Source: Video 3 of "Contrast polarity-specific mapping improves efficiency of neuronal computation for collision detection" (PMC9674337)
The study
The authors use calcium imaging, electrophysiology, drugs, modelling and jump tests in grasshoppers (Schistocerca americana) to study how one identified collision-detecting neuron, the lobula giant movement detector (LGMD), handles light (ON) and dark (OFF) approaching objects.

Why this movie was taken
Earlier work concentrated on black approaching objects. Here a simulated white object approaches (looms) in front of the right eye of an adult; no drug is mentioned. One LGMD was filled with the calcium dye Oregon Green BAPTA-1 and filmed in wide field with a CCD camera. Grey level is the calculated dF/F, the fluorescence change relative to the pre-stimulus baseline, from the same trial as the raw-fluorescence Video 2. Brighter means more calcium; in the dendrites this reports calcium entry at synapses. The inset at upper left shows the stimulus. Dendritic field C is at top right, in focus; field A is near the centre. After a loom the screen returns abruptly to its background. 5 Hz, shown at real speed; image about 630 × 470 µm; scale bar 100 µm.

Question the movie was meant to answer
Where in the neuron, and when, does calcium change as a white object approaches?

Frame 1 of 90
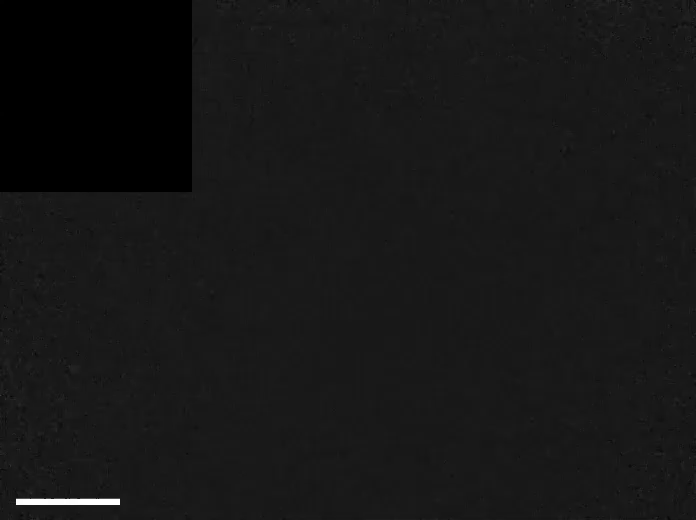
The LGMD is a single large neuron in each optic lobe's lobula that collects visual input from across one eye. Earlier work showed that its big fan, field A, receives thousands of retinotopically arranged excitatory synapses carrying local luminance changes, largely through calcium-permeable nicotinic acetylcholine receptors. The smaller fields B and C were known mainly as sites of GABAergic feedforward inhibition. The cell drives the DCMD neuron spike for spike, and the DCMD carries the warning to the thoracic motor circuits for jumping and flight. During a loom, firing typically rises, peaks and falls as excitation competes with inhibition.

A white object expands by brightening edges, so it should recruit ON rather than OFF pathways. Chloride-conducting GABA receptors admit little calcium, so a local calcium rise would point to excitatory synapses there, although voltage-gated calcium entry could contribute. The test is whether ON input lands on field A, as OFF input does, or somewhere else, such as field C.

For now the neuron is at its calcium baseline: the inset shows a dark screen with no object, and dF/F is uniformly low. The dye-filled dendrites are invisible because dF/F subtracts their resting fluorescence, and neither field A nor field C stands out. Weak spontaneous synaptic activity could still go undetected.

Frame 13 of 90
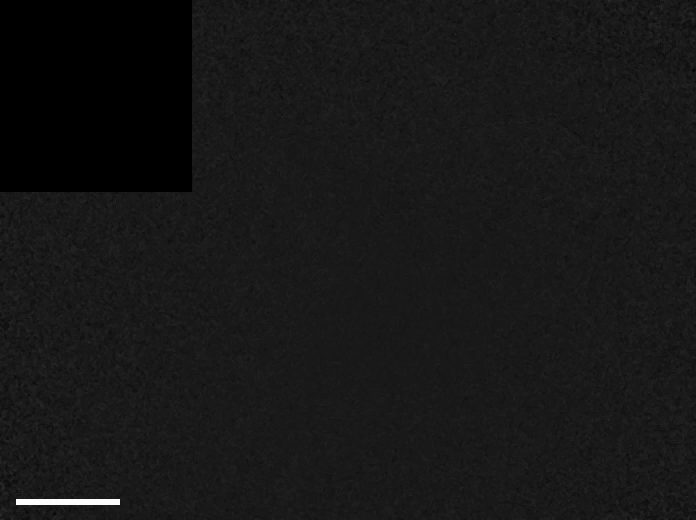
The LGMD stays at its calcium baseline for these 2.4 seconds. The screen is still dark, with no visible object, and neither field A nor field C rises above the background. The slightly coarser grain toward the margins follows no dendrite and is best read as noise where dye fluorescence is weak, not as synaptic calcium.

This steadiness suggests that, with no brightening edges to drive ON pathways, calcium entry and clearance are roughly balanced throughout the filled dendrites. It does not prove the synapses are silent: at 5 Hz in wide field, scattered single synaptic events would probably be too small and brief to see. It does mean that a later rise confined to one field and timed to the expanding object could be attributed to the stimulus rather than to drifting resting calcium.

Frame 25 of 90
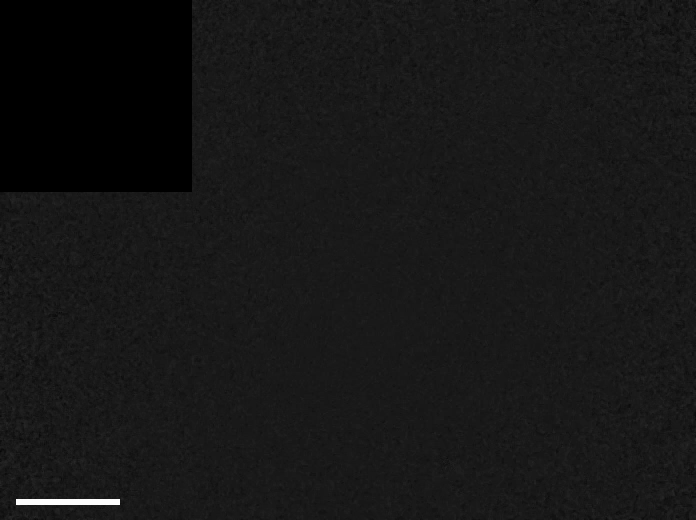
The LGMD remains at calcium baseline through about 4.8 seconds: the stimulus screen is still dark, and neither field C nor field A rises above the frame-to-frame noise. With no visible brightening edge, the ON pathways have nothing to report, so the dendrites show no net calcium gain.

The lack of drift also says something about the cell's health and the recording. A dye-filled neuron that was leaking calcium through damage, or bleaching noticeably, would probably show a slow change in dF/F along its branches, and none appears. Resting calcium is therefore stable enough for even a modest, local rise to be meaningful. A real loom begins with an object subtending a very small angle, so the earliest expansion may cover too few ommatidia to produce a detectable signal; calcium could lag the first visible stimulus.

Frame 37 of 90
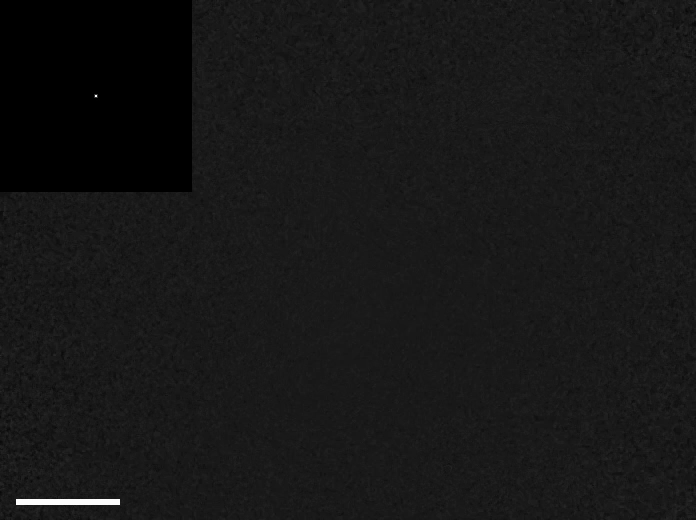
The LGMD now has a stimulus but no convincing calcium response. A tiny white object is on the screen by about 5.0 seconds and has grown only slightly by 7.2 seconds, while field A stays at baseline. Field C lightens very faintly around 6.4-7.0 seconds and fades again, but a thin strand with light and dark edges along its main branch at the same moment points to a slight tissue shift; a small spontaneous input cannot be excluded.

This lag fits the geometry of an approach at constant speed, where angular size grows slowly for most of the approach and then very steeply just before collision. At this stage the object's brightening edges probably cross only a few ommatidia, and slowly, so few ON afferents are active together and any calcium they admit is cleared or lost in the wide-field noise. Even the object's first appearance, a small local ON step, leaves no visible trace.

The mere presence of a small bright object is therefore not enough for a clear dendritic calcium rise. Weak synaptic input or occasional spikes remain possible.

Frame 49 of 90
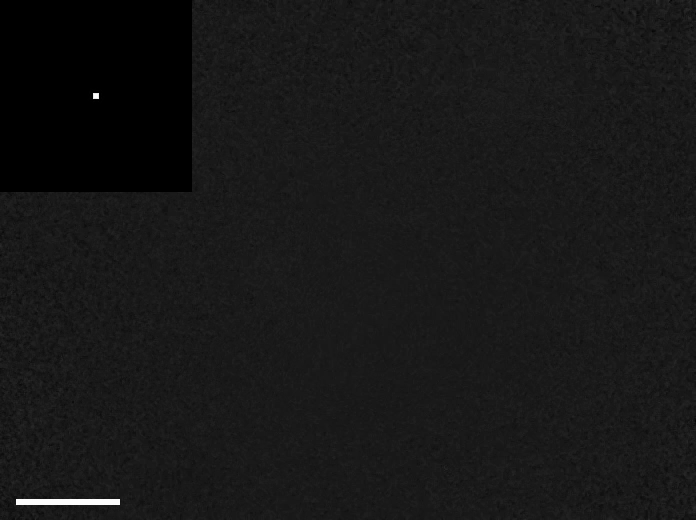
The LGMD still shows no clear calcium response at about 9.6 seconds, although the white object has grown about 2.3-fold in width since 7.2 seconds. Neither field C nor field A rises convincingly above the noise. For a constant-speed approach, that growth puts the simulated collision less than 2 seconds away, so most of the expansion is still to come.

The object still spans only about 3% of the screen's width, so its brightening edges probably reach few ON afferents per unit time. Those inputs may already be depolarizing the neuron slightly, or even triggering spikes, without admitting enough calcium to show in wide-field dF/F. Feedforward inhibition could also be limiting voltage-gated calcium entry, but sparse excitation is the simpler explanation. The silence so far argues that measurable dendritic calcium needs faster or broader recruitment of synapses than this slow growth provides.

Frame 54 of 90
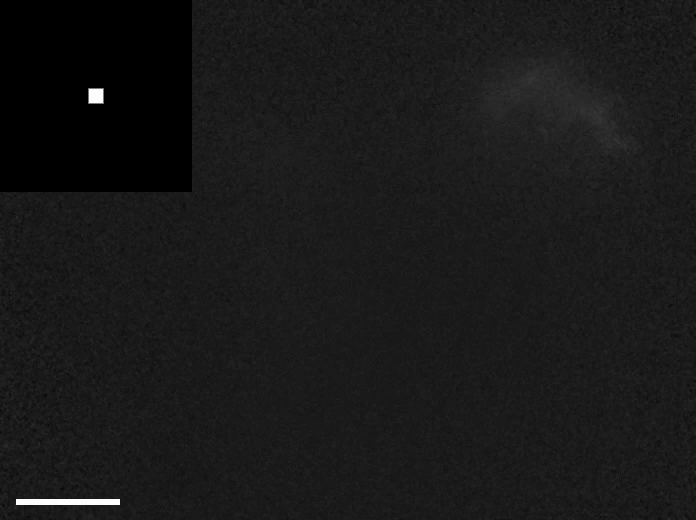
The LGMD has begun taking up calcium in field C, the first sign of where ON input reaches this cell. A faint rise in field C is discernible by about 10.0 seconds and strengthens through 10.6 seconds into an arc along its branches, as the object grows from about 3% to 8% of the screen's width. That acceleration puts simulated collision near 11.3 seconds.

The faster-moving bright edges probably now activate enough ON afferents together for calcium entry to outpace clearance. The simplest reading is excitatory, calcium-permeable synapses in field C, beyond its known GABAergic inhibition. Local voltage-gated channels could contribute, but calcium entry driven by spikes throughout the dendrites would not readily explain so local a rise. Across the dendritic tree, by 10.6 seconds, only a barely perceptible patch lightens, at under a third of field C's gain. Field C's better focus may favour its detection, so weak input elsewhere is not excluded. The signal spans much of the field although the object is still small, perhaps because these inputs are only coarsely mapped, though wide-field blur also spreads it.

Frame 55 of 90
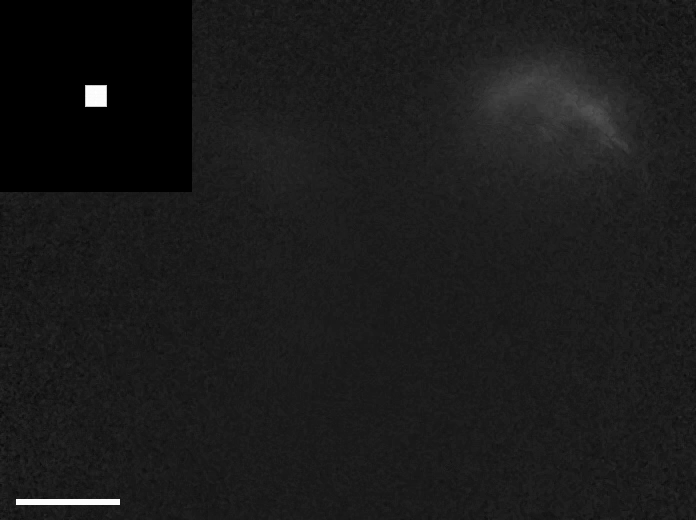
The LGMD's field C is gaining calcium faster. In 0.2 seconds its arc brightens clearly, and individual branches sharpen toward its outer end, while the object widens from about 8% to 11% of the screen. That growth still puts simulated collision near 11.2-11.3 seconds. The faster edges probably recruit more ON afferents within each interval, so calcium entry further outpaces clearance. Oregon Green BAPTA-1 also lets calcium linger, so part of the brightness is accumulation rather than current input.

The rise strengthens in the same branches instead of spreading outward from one point, which fits synapses distributed through field C better than calcium diffusing along it. The faint, diffuse patch across the dendritic tree from field C has about doubled and is now above the noise, so a second part of the cell is taking up a little calcium. It lies on the opposite side of the tree from field A's fan, which an approaching black object lights up in this same cell, so it is more probably a trunk or another field than field A's ON input.

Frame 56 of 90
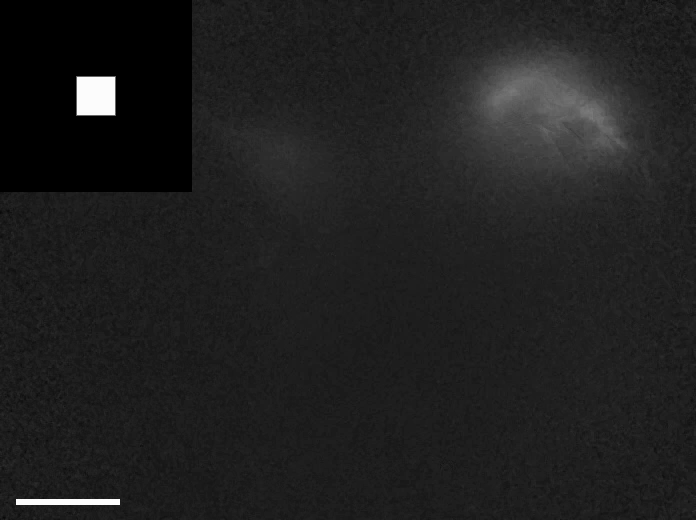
The LGMD's field C is still gaining calcium, and the second, weaker site is growing with it. By 11.0 seconds, field C's arc is brighter along its whole length, especially at its inner end, and branches inside its curve appear. Fine dark lines beside some of them suggest slight tissue movement, which would not explain the broad rise. The object nearly doubles in width, from about 11% to 20% of the screen, so its longer, faster edges probably drive many more ON afferents together; simulated collision remains near 11.2 seconds.

The patch across the dendritic tree has more than doubled in the same place, so it is real calcium. A darker gap separates it from field C, arguing against light spreading from there. A black approaching object lights the same patch in this cell, so it does not depend on ON input alone. Voltage-gated entry during spiking would fit: earlier work placed calcium channels at the spike-initiation zone and along half of the neurite leading to it from the dendrites (PMC5947989). Field B synapses remain possible. Its faintness cannot be read as weak entry while it is out of focus.

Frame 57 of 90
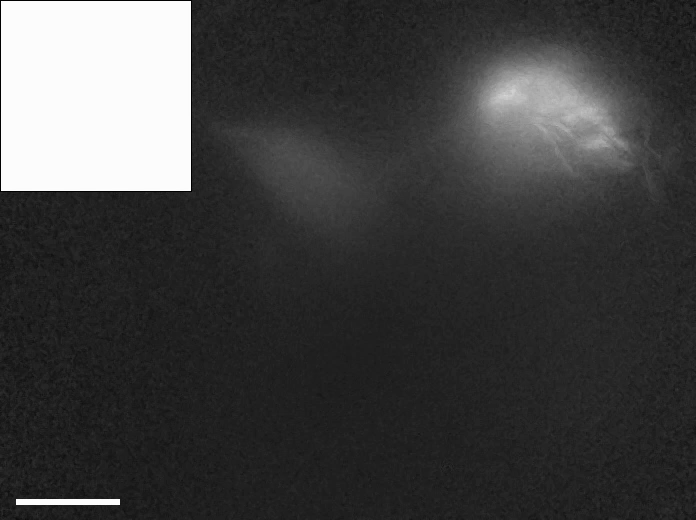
The LGMD is taking in calcium at its fastest rate so far, just as the simulated collision arrives. The object jumps from about 20% of the screen to filling it by 11.2 seconds, confirming the predicted collision time. Its bright edges have swept most of the screen in 0.2 seconds, so ON afferents across a wide area were probably driven almost together. Field C brightens strongly throughout, most at its inner end and in its outer branches. Some fine paired light and dark lines there probably reflect slight movement.

The second site has tripled: a smooth wedge that narrows away from field C, with a darker gap still between them. Its shape fits an out-of-focus trunk tapering toward a single process, probably the neurite leading to the spike-initiation zone, where spike-driven calcium entry is plausible; field B is not excluded.

Field A's fan, where an approaching black object raises calcium strongly in this cell, gains only a diffuse glow. That glow has kept close to a tenth of field C's gain over the last few frames, as light scattered from field C would, so ON input there is at most weak.

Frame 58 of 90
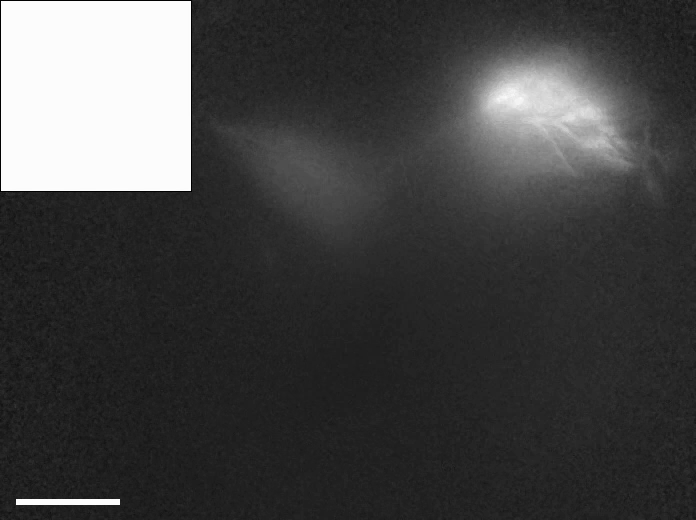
The LGMD's field C keeps gaining calcium after the simulated approach has ended. The object already filled the screen at 11.2 seconds, yet by 11.4 seconds the whole arc is brighter, most strongly at the end nearer field A. With no edge left to move, this rise probably reflects the final sweep working through photoreceptors and ON pathways, plus receptors still open and calcium accumulating faster than it is cleared. A sustained response to the bright screen could add to it; 5 Hz sampling cannot separate these.

Individual branches inside field C's curve now stand out as continuous bright processes with less dark edging, which supports calcium within the dendrites rather than tissue movement.

The wedge across the tree gains only slightly. If its calcium is mainly spike-driven, firing may already be falling as inhibition takes hold, but weak focus and the lack of a voltage recording leave that a guess.

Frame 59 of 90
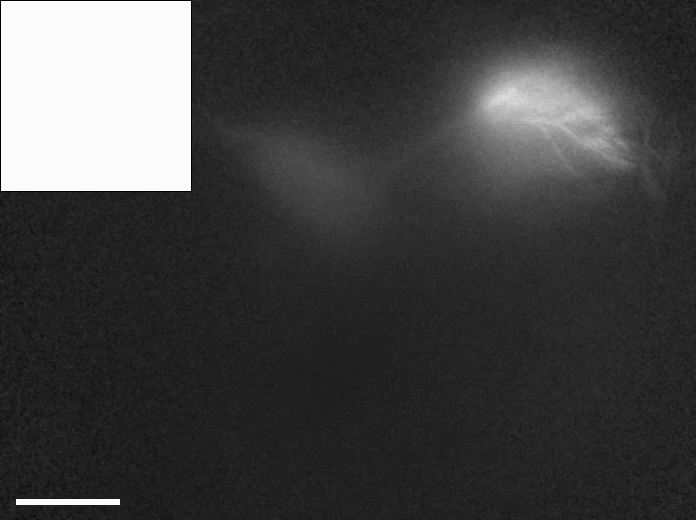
The LGMD's field C has passed its calcium peak, and removal now outpaces entry. The screen is still fully bright, yet by 11.6 seconds field C has dimmed along the whole arc, including its brightest inner end and its outer branches. The decline weakens my suggestion that steady brightness might sustain the rise: the main drive was probably transient, coming from ON afferents excited by brightening edges, though some weaker sustained input could persist.

With that drive fading, pumps, exchangers and buffers probably lower free calcium in the branches. The known GABAergic feedforward inhibition could help by curbing voltage-gated entry, but loss of excitation alone would suffice. The dye's own kinetics smooth the decay, so synaptic input may have fallen earlier than the fluorescence did.

The wedge across the tree peaked together with field C and has lost the same share of its signal, about 13%. Calcium entry therefore waned at both sites at about the same time, as expected if spiking driven by field C's excitation fed the wedge, though shared timing does not prove that.

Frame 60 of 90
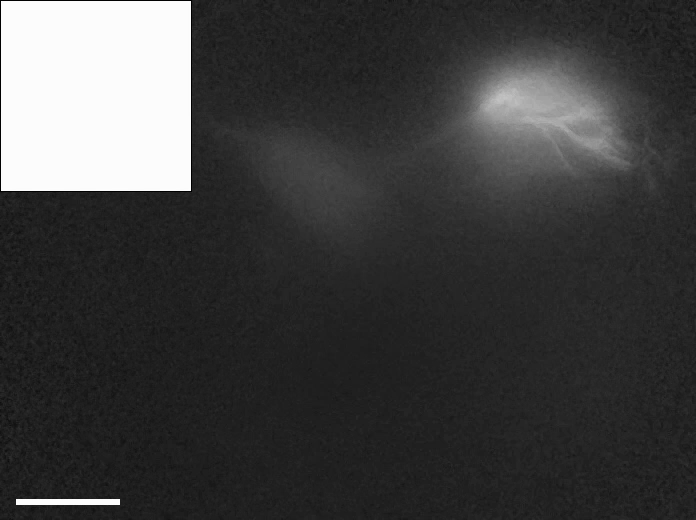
The LGMD's field C keeps clearing calcium while the screen stays fully bright. By 11.8 seconds its arc is dimmer again, most obviously at the bright inner end and in the diffuse glow, and the faint outermost twigs have nearly faded. Two consecutive falls under steady light strengthen the view that moving bright edges, not brightness itself, supplied most of the excitation.

The thicker branches inside the curve now stand out as smooth, continuous processes. Their lower surface-to-volume ratio probably lets them hold calcium longer than fine twigs, although slight tissue movement bringing them into sharper focus could do the same.

A faint strand also leads from field C's inner end toward the wedge. It is probably the neurite joining field C to the rest of the tree, carrying modest calcium from spike-driven entry or diffusion, but it is too weak to time. The wedge keeps pace with field C, both now at about three-quarters of their peak, with no sign of delayed strong input there.

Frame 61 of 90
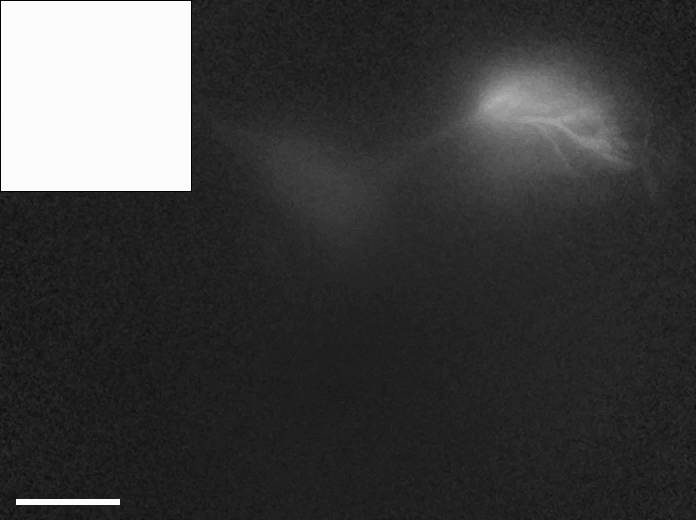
The LGMD keeps clearing calcium from field C, now for a third consecutive interval under an unchanged bright screen. By 12.0 seconds the bright inner end and the surrounding glow have dimmed again, while the thicker branches inside the curve fade less and stand out against them. That contrast fits slower clearance in larger processes, though a slight focus change is still possible.

The strand from field C's inner end toward the wedge persists and is, if anything, a little easier to follow, supporting its reading as the connecting neurite. I earlier allowed that its calcium might have diffused from field C, but that now looks unlikely: the gap is roughly 90 µm, and buffered calcium would probably need tens of seconds or more to cross it. Local voltage-gated entry during spiking is more plausible.

The wedge dims again in step with field C, both now at about two-thirds of peak, so no new input is evident there.

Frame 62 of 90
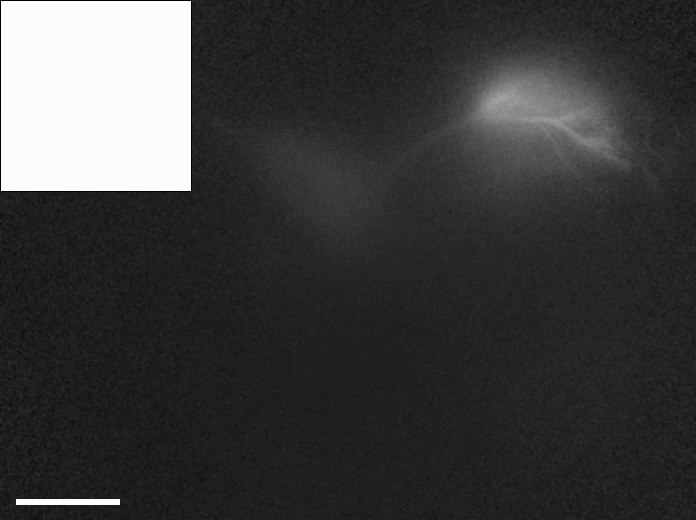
The LGMD is still clearing calcium from field C, at a gentle pace: by 12.2 seconds the bright end nearest field A and the glow around it are slightly dimmer, and the screen remains fully bright. One second after the object filled the screen, much of the signal is still there. Buffering by the dye and the cell, slow extrusion and perhaps some residual ON input could all prolong it, so the remaining brightness does not measure current synaptic drive.

The thin side branch below the main process has become fainter and looks blurred into two strands, and the outermost twigs appear slightly displaced. That points to small tissue movement, so I would now put less weight on the apparent difference in clearance between thick and fine branches.

The wedge has dimmed a little, while the connecting neurite stays faintly visible. With no new luminance change, neither region shows fresh calcium entry.

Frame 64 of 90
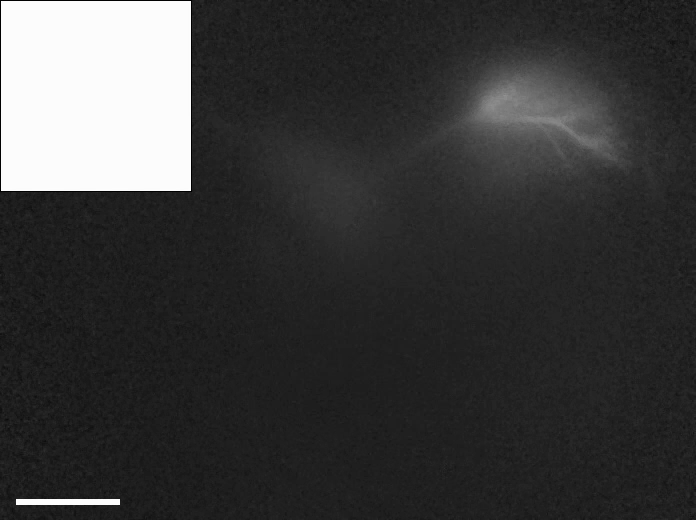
The LGMD continues to clear calcium from both sites under an unchanged bright screen. By 12.6 seconds, 1.4 seconds after the object filled it, field C is dimmer along its arc and in the surrounding glow, but its inner end and main branch remain well above baseline. A smooth decline with no rebound fits ON drive that was mostly transient, followed by gradual extrusion of calcium released from buffers, including the dye itself. Weak continuing input could still slow the fall.

The wedge looks closer to background, especially at its narrow end, only because it started dimmer. Both sites have fallen to a little under half of their peak, 1.2 seconds after it, so calcium is being removed at much the same relative rate in each.

Field C's lower side branch is a single strand again, which supports tissue movement as the cause of its earlier doubling. The connecting neurite fades and reappears over this interval, so its calcium cannot be timed reliably.

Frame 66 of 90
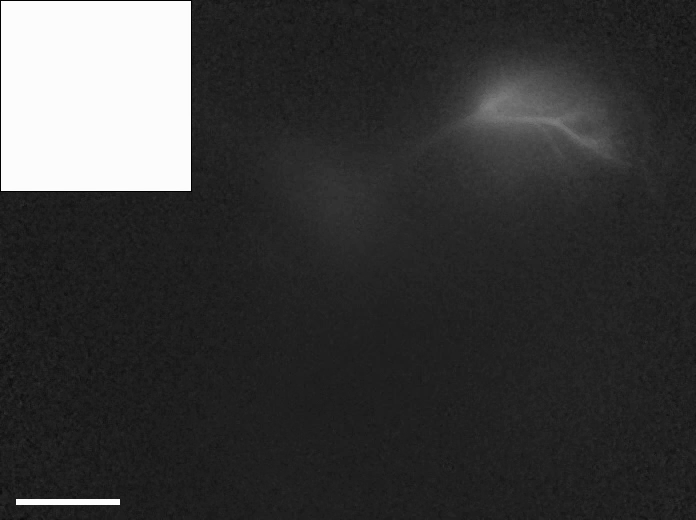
The LGMD goes on lowering calcium in field C with no sign of new entry: by 13.0 seconds the bright inner end and surrounding glow have dimmed a little more, while the screen stays fully bright. Calcium is still clearly raised 1.6 seconds after its peak, so clearance takes seconds, probably because the dye and the cell's own buffers release calcium to the pumps only gradually.

The main branch looks crisper even as the field dims, and the lower side branch briefly doubles again before fading. A dendrite cannot branch and rejoin this fast, so the tissue is probably shifting slightly, perhaps with ventilation.

The wedge is marginally fainter, and the connecting neurite is discernible mainly near field C. With ON drive waning, the neuron is nearing a useful test: when the screen goes dark again, a field-wide OFF step should show whether this poorly focused field A can produce a visible calcium signal.

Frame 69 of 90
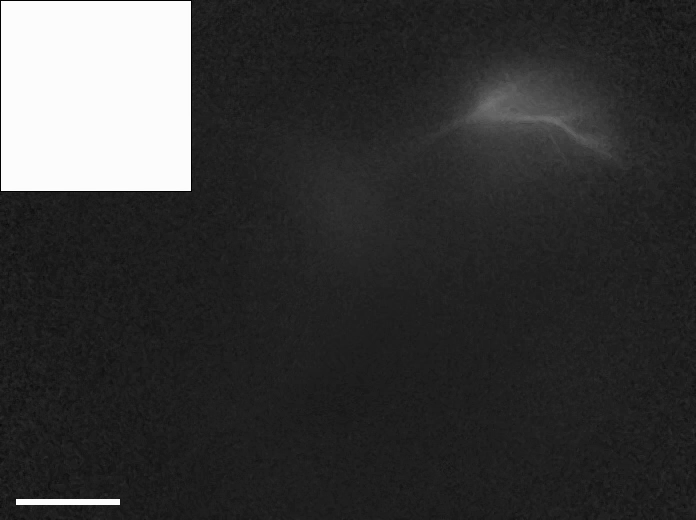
The LGMD is removing calcium from field C where it entered, rather than draining it into the rest of the tree. Between 13.0 and 13.6 seconds the inner end and surrounding glow dim a little further, with no lasting gain in the connecting neurite, which merely becomes clearer and fainter again as the tissue shifts. Pumps and exchangers along field C's own branches are the probable route, with buffers slowing the process: its main branch and inner end are still raised 2.2 seconds after the peak.

The wedge has shrunk to a faint patch, at about a third of its peak like field C, so whatever brought calcium there has not been renewed. The screen remains fully bright, and neither site shows a second rise. This further supports brightening edges as the main drive, though weak sustained ON input too small to offset clearance would go unseen.

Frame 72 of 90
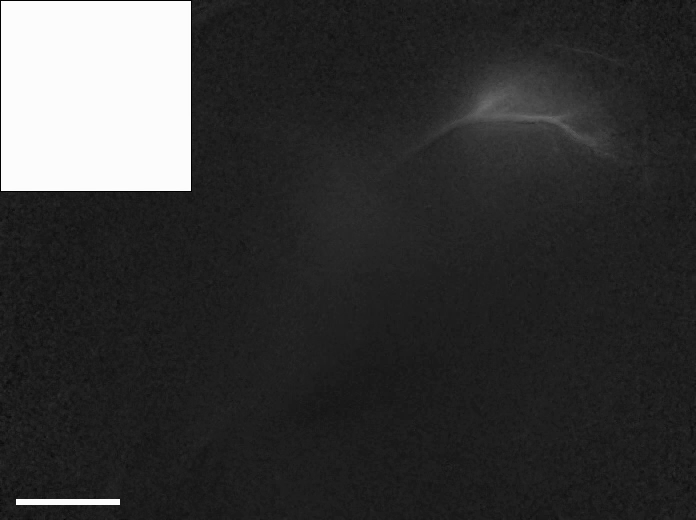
The LGMD is still slowly clearing calcium from field C under the unchanged bright screen. By 14.2 seconds, 2.8 seconds after the peak, the glow around its branches is slightly dimmer, while the inner end and main branch stay raised. The loss per interval is now very small, as expected when calcium unbinds gradually from the dye and the cell's buffers for removal.

The connecting neurite is clearer and can be followed farther toward field A, which could mean fresh spike-driven calcium entry. Tissue movement is more likely: over the same interval a thin dark line deepens along the main branch, a fine strand appears beyond field C's outer side, and the lower side branch disappears. Because dF/F subtracts the resting image, a shifted dye-filled branch leaves such light and dark edges without any calcium change.

The wedge and field C are both down to about a quarter of their peak and still falling, and field A's fan has darkened slightly too, so no site shows convincing new input.

